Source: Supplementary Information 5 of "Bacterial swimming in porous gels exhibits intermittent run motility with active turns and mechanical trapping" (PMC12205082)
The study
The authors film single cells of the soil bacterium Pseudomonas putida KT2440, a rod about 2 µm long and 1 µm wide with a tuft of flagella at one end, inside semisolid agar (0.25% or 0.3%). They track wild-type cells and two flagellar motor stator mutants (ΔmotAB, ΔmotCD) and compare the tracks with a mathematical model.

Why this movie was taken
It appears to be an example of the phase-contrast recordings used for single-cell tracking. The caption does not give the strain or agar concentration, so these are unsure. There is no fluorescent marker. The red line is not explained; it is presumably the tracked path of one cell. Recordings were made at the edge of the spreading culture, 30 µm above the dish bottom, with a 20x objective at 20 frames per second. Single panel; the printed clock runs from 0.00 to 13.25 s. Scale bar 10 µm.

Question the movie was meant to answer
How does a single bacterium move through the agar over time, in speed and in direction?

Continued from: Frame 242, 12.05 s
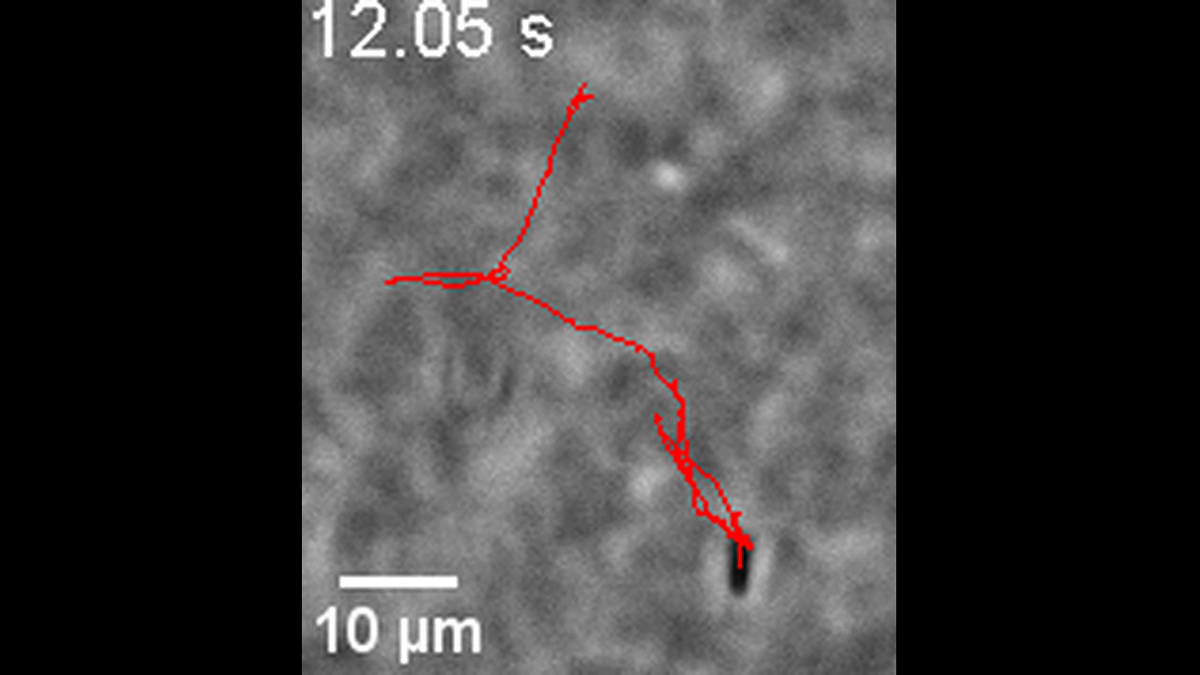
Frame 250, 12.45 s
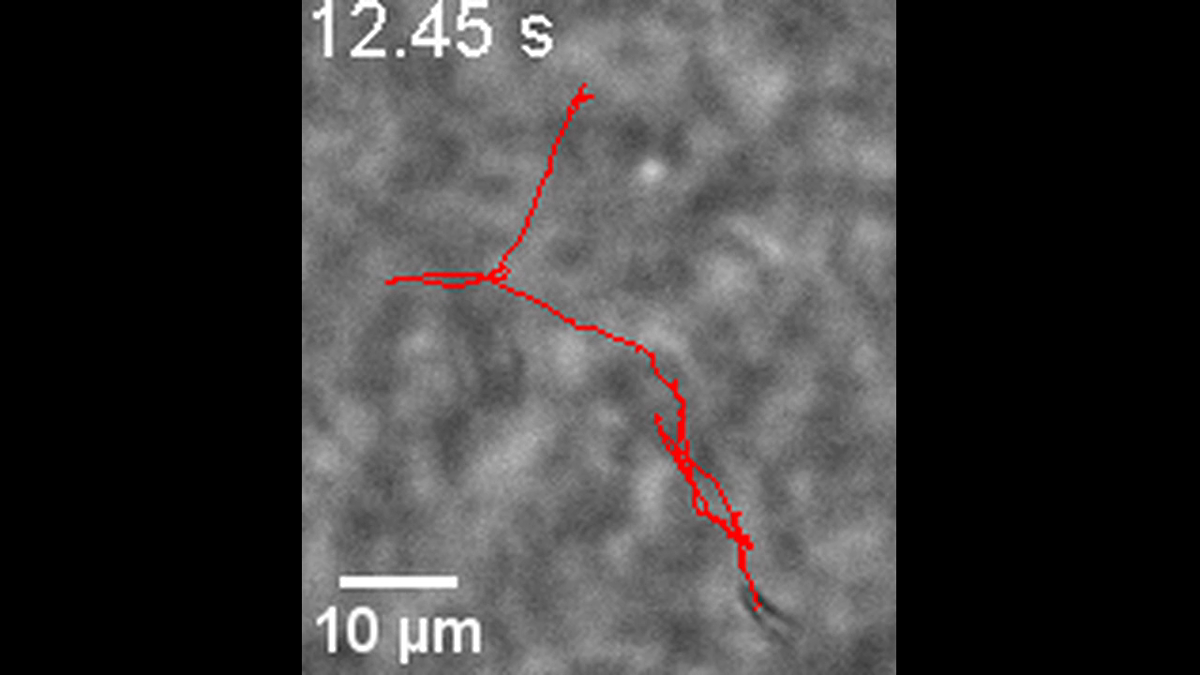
The tracked cell's opening past the far trap is real but short, and the gel soon deflects it again. It hardly advances by 12.10 s, moves about 2 µm by 12.20 s, then jumps about 1.5 µm in 0.05 s, roughly 30 µm/s, with the original front pole still leading. After 12.25 s its centre gains only about 1 µm while its body swings some 40° or more. The rear end shifts little as the front sweeps sideways, the opposite of the levering around a lodged front seen in the far trap. Continued thrust sliding the front along a new obstacle fits this best.

The rod also changes from solid and dark to a hollow outline that forks toward the front, so its front is probably tilting out of focus. The cell may be following a passage that runs in depth, where the track would understate its speed.

The striped, defocused cell below the first junction changes its pattern at about 12.2 s and stays in place, while a bright, defocused cell swims away from beside it at 20 µm/s or more.

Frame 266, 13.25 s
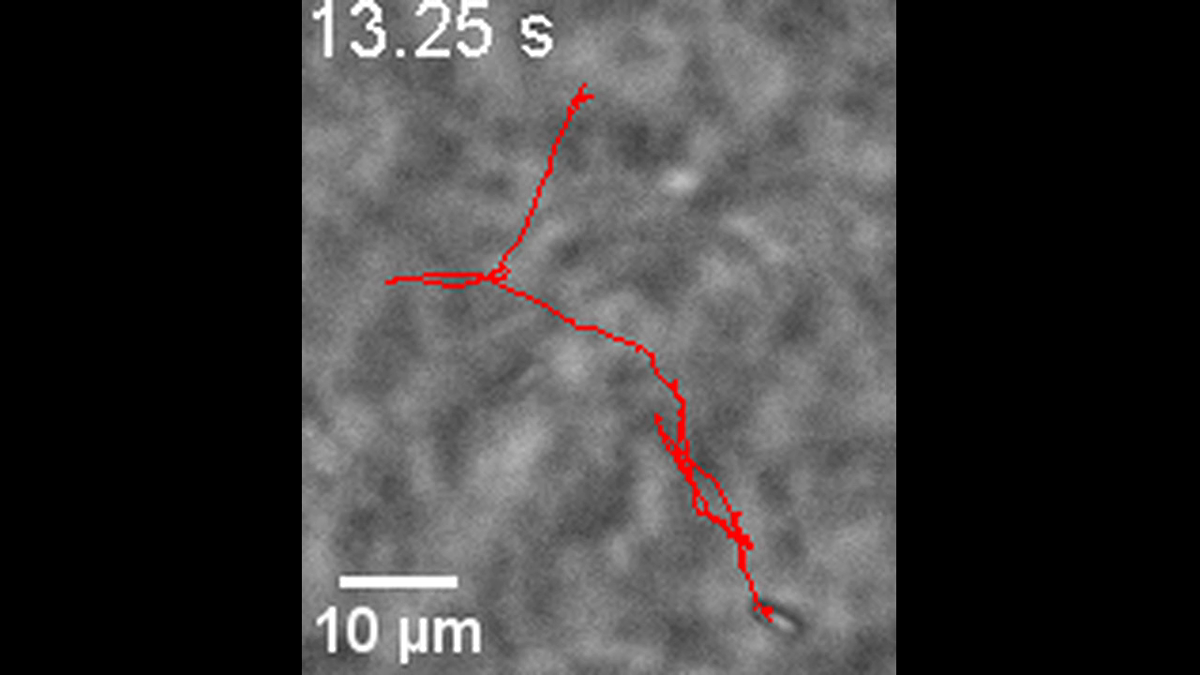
The tracked cell ends the movie caught again, its front end swinging around a rear that hardly moves. Its centre gains only about 1 µm in 0.8 s. The body turns slowly until 12.85 s, rocks back and forth, and then swings about 30° between 13.10 and 13.25 s, probably through thrust against shifting gel contacts. By 12.60 s the fork has closed into a sharper rod, so the front tilted back towards the focal plane, which weakens the idea of a passage running in depth.

The bright, defocused cell runs on for about 10 µm at 25 to 40 µm/s, stalls after 12.85 s and fades. The striped one below the first junction changes direction sharply near 13.0 s without moving away, as expected of an active, held cell.

Over 13.25 s the tracked cell's net displacement is about 50 µm, under 4 µm/s, despite bursts of 20 to 60 µm/s or more. Gel trapping, rather than weak thrust, probably limits its spread.

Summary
A tuft of flagella at one pole drives *Pseudomonas putida* through a water-filled agar mesh, and the mesh decides where that thrust becomes movement. The tracked rod, about 6 to 7 µm long, was first confined, then ran about 12 µm (0.95–1.95 s). It was trapped at about 2.1 s, backed out by 3.05 s and left the junction along a third route. It rounded a tight corner without visible reversal (3.65–4.70 s), so sustained thrust could also find openings. From 4.90 to 12.05 s it shuttled within one passage. It reversed out of blockages, entered a dead end (8.35–8.85 s), and was held twice in the same far trap, for about 1.3 and 2 s. It passed that trap at 12.05 s after a short retreat and a changed angle, then was caught again. A neighbour alternated in the same way between holds and fast runs of 6 to 8 µm (3.10–3.35 and 6.05–6.15 s) before it left the focal plane at about 8 s. Motor switching probably caused the longer reversals, because they covered too much distance for gel recoil alone. Neither flagella nor pores were resolved.

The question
The movie answers this clearly for one cell, but only partly for bacteria in agar generally. Speed alternates between near-zero holds of roughly 0.1 to 2 s and bursts of about 20 to 60 µm/s, with single steps near 70 µm/s. About half of the time the cell moves at less than 7 µm/s, and the net result is about 50 µm in 13.25 s. Direction changes by reversals without turning the body around (2.60–3.05, 4.90–5.05, 5.95–6.15, 7.95–8.25, 8.85–8.95 s) and by gradual or abrupt deflections (1.35–1.50, 3.65–4.70, 6.25–6.30 s). The crossed and retraced track at 9.30 and 13.25 s shows repeated use of one passage. Strain and agar concentration are unknown, depth is unmeasured, and the movie cannot show what MotAB or MotCD contributes.

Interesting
First, the held cell pivots, its rear sweeping further than its front (6.80–7.20 and 9.65–9.85 s), before backing out along a shifted line. Pivoting may set the exit direction. The rotation is clear, but its cause is only probable. In *P. aeruginosa* in soft agar, flagella of trapped cells swing between adjacent pore openings and help reorientation (PMC13188907), and something similar could act here. Labelled flagella, and cells de-energised while trapped, would separate thrust from thermal motion and gel relaxation.

Second, the two exits from the far trap lie within about half a micrometre of each other over their first 2 to 3 µm, and the body turns the same way in nearly the same place on two passes (abruptly at 6.25–6.30 s, gradually at 8.95–9.20 s). Stable pores may impose paths, so successive turns would not be independent. I am only moderately sure. Labelled agar or overlaid tracks of several cells could test this.

Third, the long backward runs averaged about 40 µm/s, while most forward runs reached 20 to 30 µm/s. Wrapped swimming, which is slower in liquid (PMC5711944), could explain slow forward motion. I am unsure, because forward steps near 60 µm/s or faster also occurred (4.65–4.75, 6.15 and 8.95 s), and the fastest backward stretch (2.60–2.75 s, about 60 µm/s) followed a path already open. Fast imaging of labelled flagella would show the mode.

